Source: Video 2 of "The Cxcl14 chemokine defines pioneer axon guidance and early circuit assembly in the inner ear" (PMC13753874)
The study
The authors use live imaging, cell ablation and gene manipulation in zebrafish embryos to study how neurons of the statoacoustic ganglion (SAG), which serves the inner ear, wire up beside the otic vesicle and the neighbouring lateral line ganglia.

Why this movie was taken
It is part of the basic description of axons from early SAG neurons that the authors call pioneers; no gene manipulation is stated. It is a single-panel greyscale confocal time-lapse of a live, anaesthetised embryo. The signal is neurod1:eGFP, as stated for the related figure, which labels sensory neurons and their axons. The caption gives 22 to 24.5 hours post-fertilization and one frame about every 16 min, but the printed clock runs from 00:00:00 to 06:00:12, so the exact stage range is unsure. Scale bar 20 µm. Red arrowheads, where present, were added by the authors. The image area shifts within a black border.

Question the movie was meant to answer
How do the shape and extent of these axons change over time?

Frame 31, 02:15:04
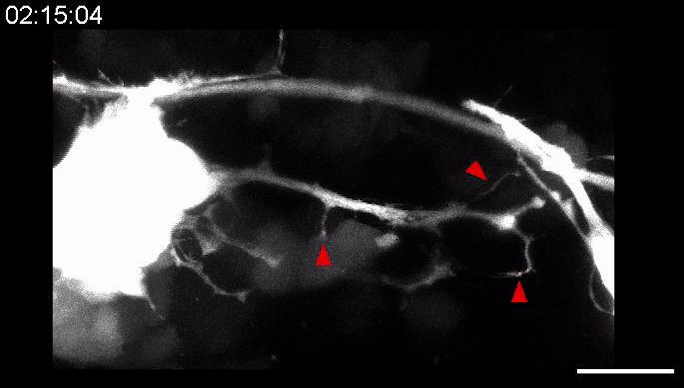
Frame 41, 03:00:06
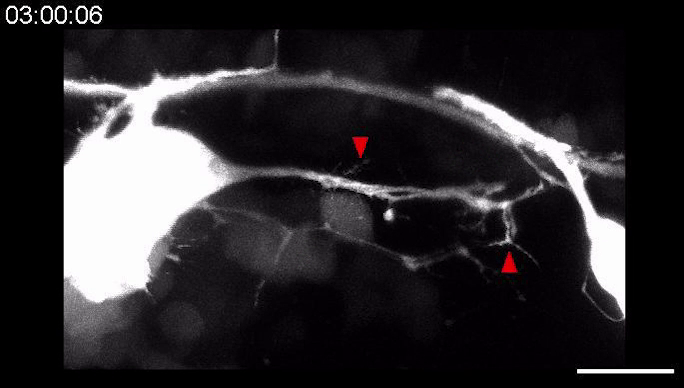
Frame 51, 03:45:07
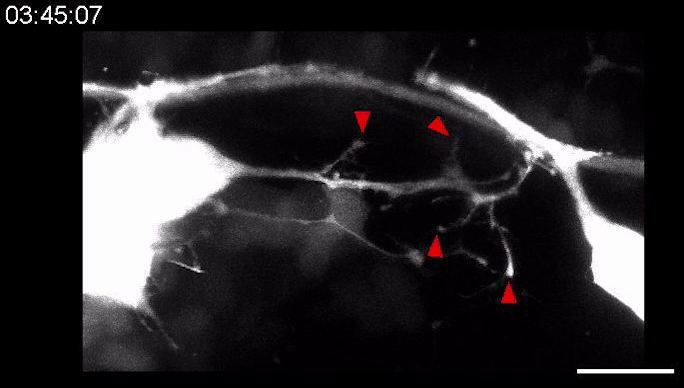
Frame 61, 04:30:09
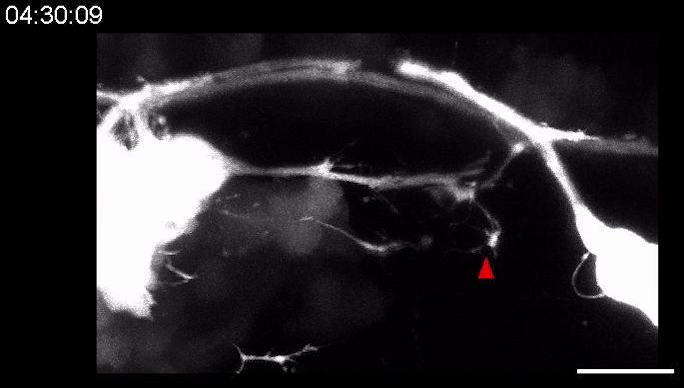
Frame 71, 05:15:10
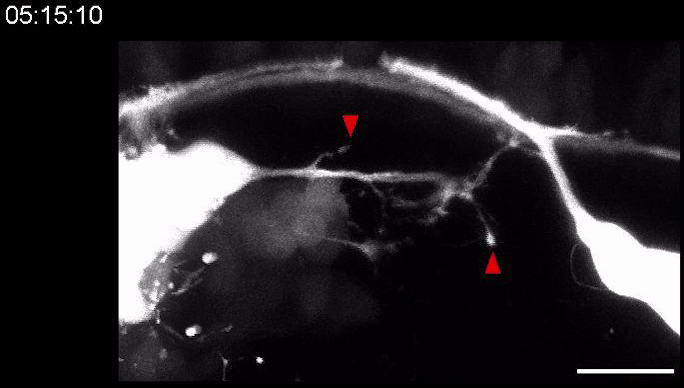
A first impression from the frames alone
A thin filament bridges first and breaks up, then the main arm docks on the same process and outlasts all other branches. Seen: at 02:00-02:30 a fine filament arcs toward the neighbour's process, and it is fragmentary by 02:45. The main arm then meets or overlaps that process from 03:00, with a bright swelling at the meeting place around 03:15-03:45, and remains as one smooth strand to 06:00. The process being met itself runs to the tract. Inference: filopodial pre-contact may guide the later arm, and the joined strand could give these axons a second route to the hindbrain tract. It is equally possible that the neighbour's axon supplies part of the bridge by growing onto the pioneer trunk, so which ganglion owns the strand is open.

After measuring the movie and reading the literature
Ear axon touches lateral line axon, releases, returns
In one zebrafish embryo a pioneer axon from the inner-ear ganglion touches a neighbouring lateral line axon, lets go and touches again, and then stays joined for three hours; the source paper already reports this contact, and the thin filament nearby does not come before it.

The first axons of the zebrafish inner-ear ganglion grow backward past the ear toward the posterior lateral line (pLL) ganglion. The first reader saw a thin filament bridge to a pLL process and break up, after which the main arm docked and outlasted all else. The parts are mostly real, but the order is wrong. Depth, ownership and cause cannot be tested in this single-colour projection of one embryo.

The movie has 25 true time points, 15 min apart. The filament is absent at 01:45, present at 02:00-02:30, fragmentary at 02:45 and gone at 03:00; it keeps signal to the far end at only 1 of 4 time points. The main arm already joins the neighbour at 02:00, when the filament first appears: the dimmest point on its path is 140, against 41 fifteen minutes earlier. The filament also starts and ends elsewhere. Guidance by it is not supported.

The arm is clearly apart at 02:45 (27, gap about 2.8 µm) and joined by eye at 13 of 13 time points from 03:00. An earlier release at 02:15 is by eye only, and its value (50) matches that at 03:00 (49), which I count as joined. The tip stays bright while apart, so fading alone does not explain it. The strand remains at 06:00 (34 against background 1). A lower branch is still faintly visible then, so 'outlasts all others' fails.

The neighbour's free tip grows to the tract by about 02:15, which fits a pLL central axon. In a cxcl14 crispant the pLL side grows toward the ear first, so ownership stays open.

Video 1 gives a partial repeat: a pioneer tip touches the pLL bundle, without a prior filament, and has withdrawn two time points later. It ends before any lasting return. Videos 3 and 6, possibly one embryo, show later strands.

The likeliest explanation is growth-cone contact followed by adhesion; the touching is seen, adhesion is inferred. The source paper reports the contact, names the partner, notes that it outlives other branches, and says it resolves by 33.5 hpf, which argues against a lasting second route to the hindbrain. Contact-and-hold is known in the zebrafish brain and zippering in culture. What is left is release and return before lasting contact, in one arm. No figure image could be opened.

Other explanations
1. The filament guides the later arm. About 5%. Against: it is first detected at the time point when the arm already touches, it starts and ends elsewhere, and it is gone when lasting contact starts. None is seen before contact in Video 1. Causal test (removing the filament) not available.

2. Projection overlap with no contact. About 15%. For: one projected channel, saturated bundle. Against: the strand ends on the bundle for 13 of 13 time points, and the paper reports contact.

3. The pLL axon supplies part or all of the strand. About 25%, not exclusive of the best explanation. For: one label; in crispant Video 5 a pLL process grows into otic territory first; the strand looks double at f41 and f65. Against: at 01:45-02:45 the arm is attached to the pioneer trunk with a free tip facing the neighbour.

4. A lasting second route to the hindbrain. Under 10%. Against: the paper says the contact is resolved by 33.5 hpf, and Video 6 shows strands thinning and shortening.

5. Focus or drift makes the apparent release. About 25%. For: tip dimmer at f35 and f38 than at f28 and f31; single frames. Against: tip equally bright at f35 (joined) and f38 (apart), and a release also seen in Video 1.

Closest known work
PMC13753874 (opened; source paper), nearest: same movie, same contact, same partner, persistence beyond other branches, later resolution. Left over: release and return before lasting contact, and filament timing.

PMC2278142 (opened, passages): live zebrafish nucMLF growth cones that contact neighbouring axons keep the contact and extend along them (11 embryos, 32 growth cones). Same kind of contact; differs in being within one brain nucleus and in being kept at first touch.

PMC5478281 (opened, passages): cultured mouse olfactory axons zipper and unzipper along shafts. Similar to the possible shift of the joint; differs in being in culture.

PMC10651105 (opened, passages): pioneer SAG neurons and neuroblast migration; SAG-pLL axon contacts not found in the passages read.

PMC5855093 (abstract only): heterotypic axon contact in the optic tract triggers fasciculation or repulsion.

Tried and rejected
Looser path boxes detoured through trunk or bundle, so a check gap sizes are not relied on. Path tracing of the filament failed at f25, f35, f38, so it was scored on hand-marked lines with an offset control. Lines for arm f61/f81 and lower branch f68/f81 missed their targets in a check and were redone. Late fixed thresholds gave false gaps as the strand dims. Video 1 paths at f75-f85, f98 and f105 detoured or crossed red overlay, so f98 and f105 were judged by eye. Ownership cannot be tested in one colour. The shift of the meeting point rests on eye marks and is kept out of the main claim.

